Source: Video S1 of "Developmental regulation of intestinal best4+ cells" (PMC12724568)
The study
The authors use zebrafish larvae to study best4+ cells, a recently described intestinal epithelial cell type absent from mice. They make transgenic reporter lines and mutants to follow these cells, and test their origin, gene regulation and function in the living animal.

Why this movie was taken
It is part of the basic description of the cells in their native tissue. The larva is Tg(best4:mApple, cryaa:eGFP), with no experimental perturbation described; the related figure uses 5 days post fertilization. A best4 enhancer drives mApple in best4+ cells, apparently shown in magenta; the grey image appears to be transmitted light. Live confocal imaging of the anaesthetised, mounted larva, one panel, one frame every 15 min; printed clock 00:00:00 to 04:15:00 (h:min:s). No scale bar is visible, and the gut region and orientation are not stated.

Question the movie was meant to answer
What do best4+ cells look like in the living intestine, and does their appearance change or stay the same over several hours?

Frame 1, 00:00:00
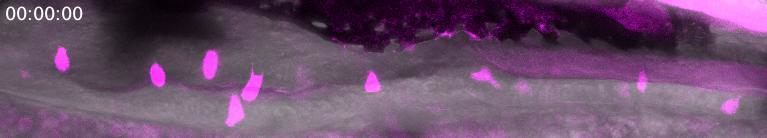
The larval intestine is a tube lined by a single layer of epithelium, in which absorptive enterocytes, mucus-secreting goblet cells, hormone-releasing enteroendocrine cells and best4+ cells share one sheet. Best4 encodes a bestrophin, a family of calcium-activated anion channels. In human gut, BEST4+ cells also express other ion-transport and pH-related genes (PMC11371329), so a role in luminal salt or acid balance is suspected but not shown here. The best4 enhancer-driven mApple asks whether these cells hold a fixed form and position over hours or remodel within the living epithelium.

At the start, best4+ cells are already differentiated enough to drive the reporter strongly. About nine bright cells lie scattered along the gut, mostly alone among unlabelled neighbours, with two close together. Other zebrafish work finds that best4+ cells depend on a late Notch signal that follows the enterocyte-secretory choice and does not appear to act by lateral inhibition (PMC12724590), so what spaces them out is open and a still frame cannot test it. Most cells are elongated or flask-shaped, as expected of cells packed into a columnar epithelium. One of the close pair has a concave end with a thin process rising from one corner, and the first cell beyond the central gap trails a thin tail, so some outlines are more elaborate than a simple column. Whether these ends face the lumen or the basement membrane is unclear. Diffuse signal outside the cells is probably autofluorescence from surrounding tissue or gut contents.

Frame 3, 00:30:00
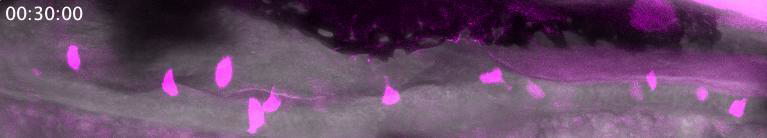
The best4+ cells keep their places in the epithelium but reshape within minutes, so their outlines are not fixed. The concave cell of the pair has a long thin process at first, raises both corners into prongs around a deeper hollow by 15 min, then becomes compact with one short point by 30 min. Farther along, a teardrop cell puts out a thin process by 15 min and keeps it, while the first cell beyond the central gap loses most of its thin tail in the same 15 min. An oval cell next to the pair forms a point and loses it again, and the cell before it tapers to a point by 30 min.

Probably the cells extend and retract actin-based protrusions between neighbours. Gut movement could also tilt cells and change their profiles, since the gut slides lengthwise, about twice as far around the pair and the teardrop as at the far end. The tissue above the gut shifts the same way by a smaller amount, so part of this is motion of the whole larva. The cells stay in order, so this shift is tissue motion, not migration.

A faint extra cell becomes clear near the far end by 15 min. It more likely entered the imaged depth than newly switched on the reporter, as mApple must be made and mature first.

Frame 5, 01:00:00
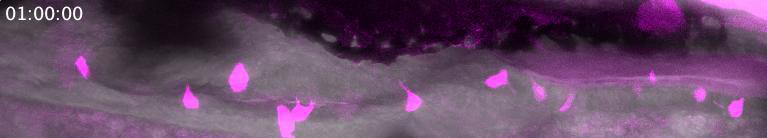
Individual best4+ cells keep remodelling while the gut wall around them deforms. The concave cell of the pair repeats its earlier sequence: its short point becomes a long thin process by 45 min, then by 1 h the cell broadens into several prongs around a hollow. This recurrence favours repeated extension and retraction, probably driven by actin, over a one-time change of shape, although tilting could still contribute. The teardrop cell retains its process, so such extensions can last at least 45 min. The cell before the pair stays tapered, and a fine strand now lies against the flank of the farthest cell, possibly another process.

The near half of the row slides toward the far end, while the far cells barely move, so the stretch just beyond the teardrop cell shortens. The teardrop's body shifts farther than its tip and the process leans back, suggesting that shear or tethering helps shape it.

Farther along, a faint spot at 45 min becomes a slender curved cell by 1 h, while two cells beyond it shrink or fade. Cells moving through the imaged depth probably explain both better than reporter switching.

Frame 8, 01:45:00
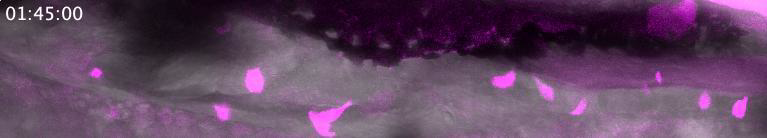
The best4+ cells keep remodelling, and the concave cell of the pair now carries one long arm. Its several prongs give way to this thick arm by 1 h 15 min, which lengthens toward the far end by 1 h 30 min and is kept, while the hollow flattens. Its partner shows a side prong from 1 h 15 min, so both cells of the pair now bear extensions. The arm probably needs cytoskeletal support, but gut motion may also stretch it: the pair and the cell before it slide about twice as far as the oval cell across the fold, so the gut wall is being sheared. The two paired cells now merge in outline, so the flattened hollow and part of the arm's shape could come from overlap.

Tilt clearly matters for some cells. The oval cell becomes almost round at 1 h 15 min and then begins to lean the opposite way, as a column would if it swung through an end-on view. The cell before the pair loses its tip and turns into a round, blurred spot.

The teardrop cell keeps its process until 1 h 15 min, then shrinks within 15 min to a small spot and is gone by 1 h 45 min. The nearest-end cell loses more than half its area, so movement out of the imaged depth is the likeliest cause. Extrusion from the epithelium is possible, but no shed cell or fragments are visible.

Farther along, the second cell beyond the central gap shows a tapering process more clearly as the whole cell brightens, so it may be coming into view. The fine strand beside the farthest cell shortens to a stub by 1 h 30 min and disappears.

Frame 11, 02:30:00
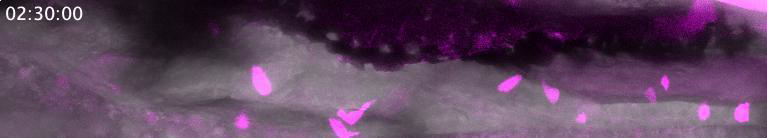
The paired best4+ cells come apart in outline, showing that their merged shape at 1 h 45 min was partly overlap. A cleft appears between them by 2 h and is complete by 2 h 15 min. This is not division, because two cells were already distinct at the start. Gut-wall deformation probably shifted them relative to each other or to the imaged plane, as the pair and the cell before it now slide about three times as far as the oval cell.

The long arm belongs to the concave cell and has now lasted about an hour, while the side prong belongs to its partner and also persists. By 2 h 30 min the arm's tip tapers and a second corner rises opposite it, deepening the hollow again.

Elsewhere, the oval cell lengthens again and slims, now leaning the opposite way from its first posture, which fits a column tilted from one side to the other better than a change in its own shape. The first cell beyond the central gap becomes a narrow spindle, while its neighbour keeps its tapering process. The nearest-end cell fades out, the cell before the pair and the curved cell both shrink, and a faint far cell becomes clearer, again probably through movement in depth.

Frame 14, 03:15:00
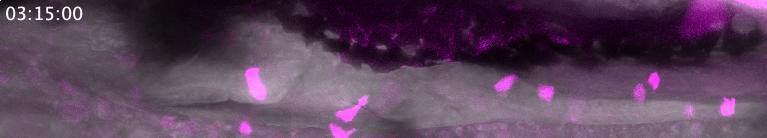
Two-pronged ends now look like something several best4+ cells can form, not a quirk of the concave cell. The farthest cell, compact at 2 h 30 min, draws one corner into a point by 2 h 45 min, much like the point it carried in the first two hours, and raises a second beside it by 3 h 15 min, leaving a notch. It keeps its size and brightness throughout, so leaving the imaged depth is an unlikely cause, though tilt is still possible. Actin-driven corner extension is my guess.

The concave cell goes the other way. Its arm narrows to a neck with a swollen tip by 2 h 45 min, its second corner and hollow are gone by 3 h, and at 3 h 15 min the neck and swollen tip remain. Its partner's side prong, partly outside the imaged field at 3 h, now angles upward and stands out, and the second cell beyond the central gap loses its tapering process.

After 2 h 45 min the far gut slides toward the near end, farthest at the far tip, so the wall there shortens. Two far cells fade nearly away within 45 min, while a fainter one brightens; mApple is long-lived, so movement in depth again fits better than reporter shutdown.

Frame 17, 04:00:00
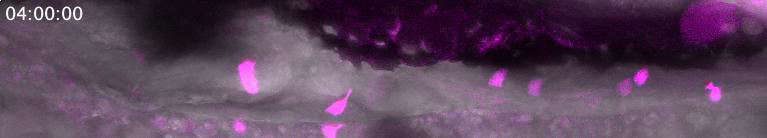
Best4+ cells keep reshaping, and the two with the clearest extensions simplify and elaborate independently. The farthest cell loses one of its two corners by 3 h 30 min; the other grows into a single spike that thickens by 3 h 45 min and ends as a bent, forked tip on a narrow neck. The concave cell loses its swollen tip by 3 h 45 min and by 4 h is a smooth teardrop with one thin process, while its partner's side prong shrinks.

Necks, swollen tips and prongs therefore look like passing states rather than distinct subtypes. Local actin assembly and contraction could produce them, though tilt and neighbours pressing on the cells remain possible.

The whole row now slides toward the near end while the tissue above the far gut does not, so the gut is moving within the body. The far cells move about twice as far as the cells nearest the other end, but the pair moves nearly as far as they do, so the shortening is local rather than even along the wall. The faint cell beside the farthest one vanishes by 3 h 30 min, and two others dim more slowly. Movement in depth remains the simplest explanation, since neighbours stay bright.

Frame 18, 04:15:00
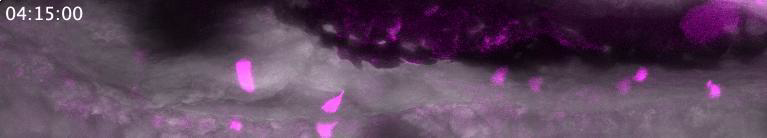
The concave best4+ cell is still changing when the movie ends. Its process shortens by about a third, to half its length at 3 h 30 min, while its body stays full and bright, consistent with cytoplasm being drawn back into the cell, probably by actin disassembly or contraction, though tilt could foreshorten it.

The farthest cell is harder to read. Its forked tip reduces to a dim, blunt knob still beside the body, and the body itself looks smaller. The other cells beyond the central gap shrink or dim in the same 15 min, while the oval cell and the pair stay bright. The far gut is therefore probably leaving the imaged depth, so this change need not be retraction.

The gut wall's motion changes too: the pair continues toward the near end, but the cells beyond the central gap stay put or shift slightly the other way. The gap between them therefore lengthens, so the preceding shortening was not a steady trend.

Over four hours, most bright best4+ cells keep their order and strong reporter signal while their outlines change repeatedly. No division or clear migration is seen. This suggests established cells with flexible shapes, seen through a gut that also tilts and shifts; whether their processes sense, signal or simply accommodate neighbours remains untested here.

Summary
Best4+ cells form a sparse minority within the single-layered intestinal epithelium, mostly separated by unlabelled neighbours. Their strong mApple signal from the first frame shows that the reporter was already established. Over 4 h 15 min most of the brightest cells persist while their outlines change.

The concave cell of the close pair moves between thin processes and a two-pronged end during the first hour. It then carries a long arm from about 1 h 15 min to 2 h 30 min, narrows to a neck with a swollen tip from 2 h 45 min to 3 h 15 min, and ends as a teardrop with a shortening process. Its partner shows a side prong from 1 h 15 min onward. The farthest cell forms two prongs by 3 h 15 min and a forked spike by 4 h. Actin-driven extension and retraction probably contribute, but tilt and pressure from neighbours may too. The oval cell turns nearly round at 1 h 15 min and lengthens again leaning the other way, as a column swinging through an end-on view would.

The gut wall meanwhile slides toward the far end until about 2 h 30 min, then partly back, deforming unevenly. Several cells fade or appear, most likely by moving through the imaged depth. No division is visible.

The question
The movie answers partly. Best4+ cells appear as scattered oval, flask-shaped or teardrop cells, some with thin processes, and their appearance does change. The strongest evidence is the concave cell at 0 h, 1 h, 2 h 30 min, 3 h 15 min and 4 h 15 min, with the farthest cell at 2 h 30 min, 3 h 15 min and 4 h. Both stay bright over those times, so simple loss from the imaged depth is unlikely. The farthest cell's last change is weaker evidence, because its neighbours shrink or dim with it. The oval cell also changes profile, but in a way that tilt explains well.

Without a membrane marker or apical-basal landmarks, the movie cannot show how much change is true remodelling rather than tilt, or whether processes face the lumen or basement membrane. Fifteen-minute sampling may also miss faster events.

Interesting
1. Individual best4+ cells extend and retract processes on different schedules. This could reflect sensing, signalling or accommodation to neighbours. I am fairly confident that outlines change, but unsure of active protrusion. Fast three-dimensional imaging with membrane and actin reporters, comparing enterocytes and mosaically inhibiting actin regulators, would test it.

2. Up to 2 h 30 min the pair and the cell before it slide two to three times as far as the oval cell. At the end the pair lies about twice as far from it lengthwise as at the start, and the cell before it has almost drawn level. That cell also shifts sideways until it lies across the fold from the oval cell, so the gut may be rolling about its axis, or opposite walls may shear past each other. The unequal displacement is clear, its cause uncertain, and active migration is not excluded. Tracking all epithelial nuclei and the muscle layer, with motility blocked, would separate these.

3. The teardrop cell shrinks and is gone by 1 h 45 min. Movement in depth is likeliest, but extrusion would mean turnover of best4+ cells. My confidence in extrusion is low. Deeper z-stacks, photoconversion tracking and a caspase reporter would decide.

